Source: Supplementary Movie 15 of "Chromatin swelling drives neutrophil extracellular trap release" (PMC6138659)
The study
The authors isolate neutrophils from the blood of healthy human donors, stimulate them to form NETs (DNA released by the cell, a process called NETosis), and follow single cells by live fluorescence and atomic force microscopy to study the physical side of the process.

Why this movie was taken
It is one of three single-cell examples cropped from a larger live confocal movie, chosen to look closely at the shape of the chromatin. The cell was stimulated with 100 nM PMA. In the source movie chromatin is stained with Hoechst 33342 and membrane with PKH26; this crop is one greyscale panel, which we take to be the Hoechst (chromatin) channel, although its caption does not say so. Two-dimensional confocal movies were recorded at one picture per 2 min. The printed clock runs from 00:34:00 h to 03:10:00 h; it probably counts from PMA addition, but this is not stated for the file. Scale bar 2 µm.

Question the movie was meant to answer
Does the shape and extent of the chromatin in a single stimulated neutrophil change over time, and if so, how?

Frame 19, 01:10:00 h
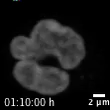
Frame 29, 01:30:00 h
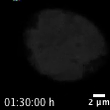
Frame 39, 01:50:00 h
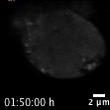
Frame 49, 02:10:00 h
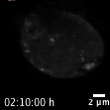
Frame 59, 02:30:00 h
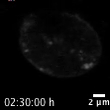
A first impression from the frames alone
Sites that exclude swollen chromatin become the sites that retain DNA after rupture. Seen: from 1:14 to 1:30 the notches are dark against the chromatin body; after the 1:32 breach, bright specks and the large patch appear in or beside them, and these outlast the interior haze. The contrast inverts at the same places. From the notes, they coincide with thick PKH26 signal in the full-field movie. Established knowledge: cationic granule proteins bind DNA. Inference: packed granules or membranes may resist the chromatin while sealed, then expose DNA-binding proteins once they rupture, and so anchor part of the NET to the remnant. Better Hoechst access after the membrane leaks could also reveal DNA already present.

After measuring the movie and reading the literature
DNA-dye spots form on some membrane clumps
After a dying neutrophil bursts and its loosened DNA drains away, bright DNA-dye spots form in the remnant, and in two of the four cells that could be mapped they lie on membrane-rich clumps present before the burst, while in the other two the thick clumps stay dark.

The cause proposed by the first reader, granule proteins anchoring DNA, is untested: no movie description lists a granule label or an impermeant dye. The spatial part could be tested, and gives a split result.

Before a PMA-stimulated neutrophil bursts, swollen chromatin presses other contents to the rim. In the main cell one notch is dark in Hoechst (10-14 against 30-36) and packed with PKH26-stained material. After the breach at 1:32 it inverts, equal to the interior at frame 35 and four times brighter at frame 59. The brightest pixel climbs from at most 26 to 98, so the site gains signal; 'retain' is the wrong word.

All six cells of the field show post-rupture foci by eye, clearly in four and weakly in two. Four could be mapped from before rupture to late. In Main and D the dark, PKH26-thick zones end brighter than the interior and the foci lie on PKH26-rich sites. In C and F the same kind of zone ends darker, with 0% and 3% of it in foci. A second test finds PKH26 enrichment in four of six cells, but its null is lenient in oval cells and most of its early frames are not clearly pre-rupture; it finds no cell in which foci sit on locally low Hoechst, which goes against exclusion as the predictor. So PKH26-rich material marks some future foci, and being a notch does not reliably do so. All of this is one recording.

PKH26 bleed-through is rejected here: bright PKH26 debris carries almost no blue and the reddest late pixels are not the bluest.

What the signal means stays open. The Hoechst total in the crop drops 39% in one frame at rupture and doubles within ten minutes, while DNA is leaving. Dye access, ions or focus must change, so brightness is not DNA amount. One interior focus that condenses from a filament 26 min after the breach favours gathering of DNA, in one cell. MPO on granules and its stable binding to nucleosomes make a protein glue plausible, no more.

The paper prints the foci in Fig. 2d without comment, and Supplementary Fig. 8c marks surface chromatin dots as possible chromatin-filled vesicles. What is left as new is the timing after rupture and a PKH26 link in two of four cells. Fig. 4 and the other supplementary pages were not viewed. The deciding experiment is an impermeant DNA dye with a granule label, followed across rupture in many cells.

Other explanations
1) Dye access/unmasking of DNA already there (mitochondrial or vesicle DNA), about 0.30. For: crop signal dips then overshoots the pre-rupture total within 10 min, and by eye the recovery starts near the breach in Main and C. Against: in Main an interior focus appears 26-28 min after the breach and goes from a short filament to a dot (frames 43-49), n = 1. The test, an impermeant dye, cannot be run.
2) Pre-existing chromatin dots or vesicles, as the paper suggests, about 0.15. For: similar places, with another dye. Against: no bright foci seen before the breach in Main at this gain; small dim ones could be hidden in the bright chromatin.
3) Focus or height change on collapse, about 0.10. Could cause the one-frame dip; does not easily give fixed foci growing for 20-40 min. Not testable in a single plane.
4) PKH26 bleed-through: rejected in this recording. PKH26-bright debris (R 174-216) has blue 2.6-4.8, background 3.0-3.4; in late frames R-B correlation among the reddest pixels is -0.29 to 0.03 in 6 of 6 cells. Contrary detail: blue in Main's high-red pixels rises from 9 to about 21, a gain in signal there that fixed bleed-through does not give.
5) Codec/chroma blur: limits position in Movie 1 to a pixel or two; foci are also in the three greyscale crops.

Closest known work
Nearest: PMC6138659 itself (opened): surface chromatin dots with SiR-DNA and the printed P3 foci. Left as new: timing relative to rupture, and overlap with pre-rupture PKH26 clumps in 2 of 4 mappable cells. PMC12629992 (passages opened): MPO binds nucleosomes stably; cryo-ET of PMA NETs shows granules and broken membranes in the DNA web; no live map of a remnant. PMC4471680 (passages opened): MPO and NE on azurophilic granule membranes, MPO partly exposed; about protein release, not DNA retention. PMC9813678 (passages opened): near-even chromatin with small histone-rich domains just before rupture; no retained foci in the passages read. PMC4221155 (abstract only): 'anchored NETs' in vivo, some membranous. PMC7132277 not available, so a report there is not excluded.

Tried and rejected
Checks (first two registrations) had wrong masks in five or six cells and are discarded, including favourable p values (A, C); Main was segmented properly in 27 and agrees with 31. In a check, A and E masks are clipped, D's late mask is slightly clipped, C and D shrank, and rotations are not independent. A check null is lenient in oval cells. My first draft counted '4 of 6' from a check as the headline and distrusted C while trusting D, although C registers no worse; both are corrected. Rejected: PKH26 bleed-through; 'retention' in the strict sense for the main patch; notch as a general predictor. Not run: impermeant dye, granule labels, salt or heparin (not available); Movie 8 (not opened); an unruptured cell followed throughout (none in the field); measured intensity dip in the other five cells (by eye only).

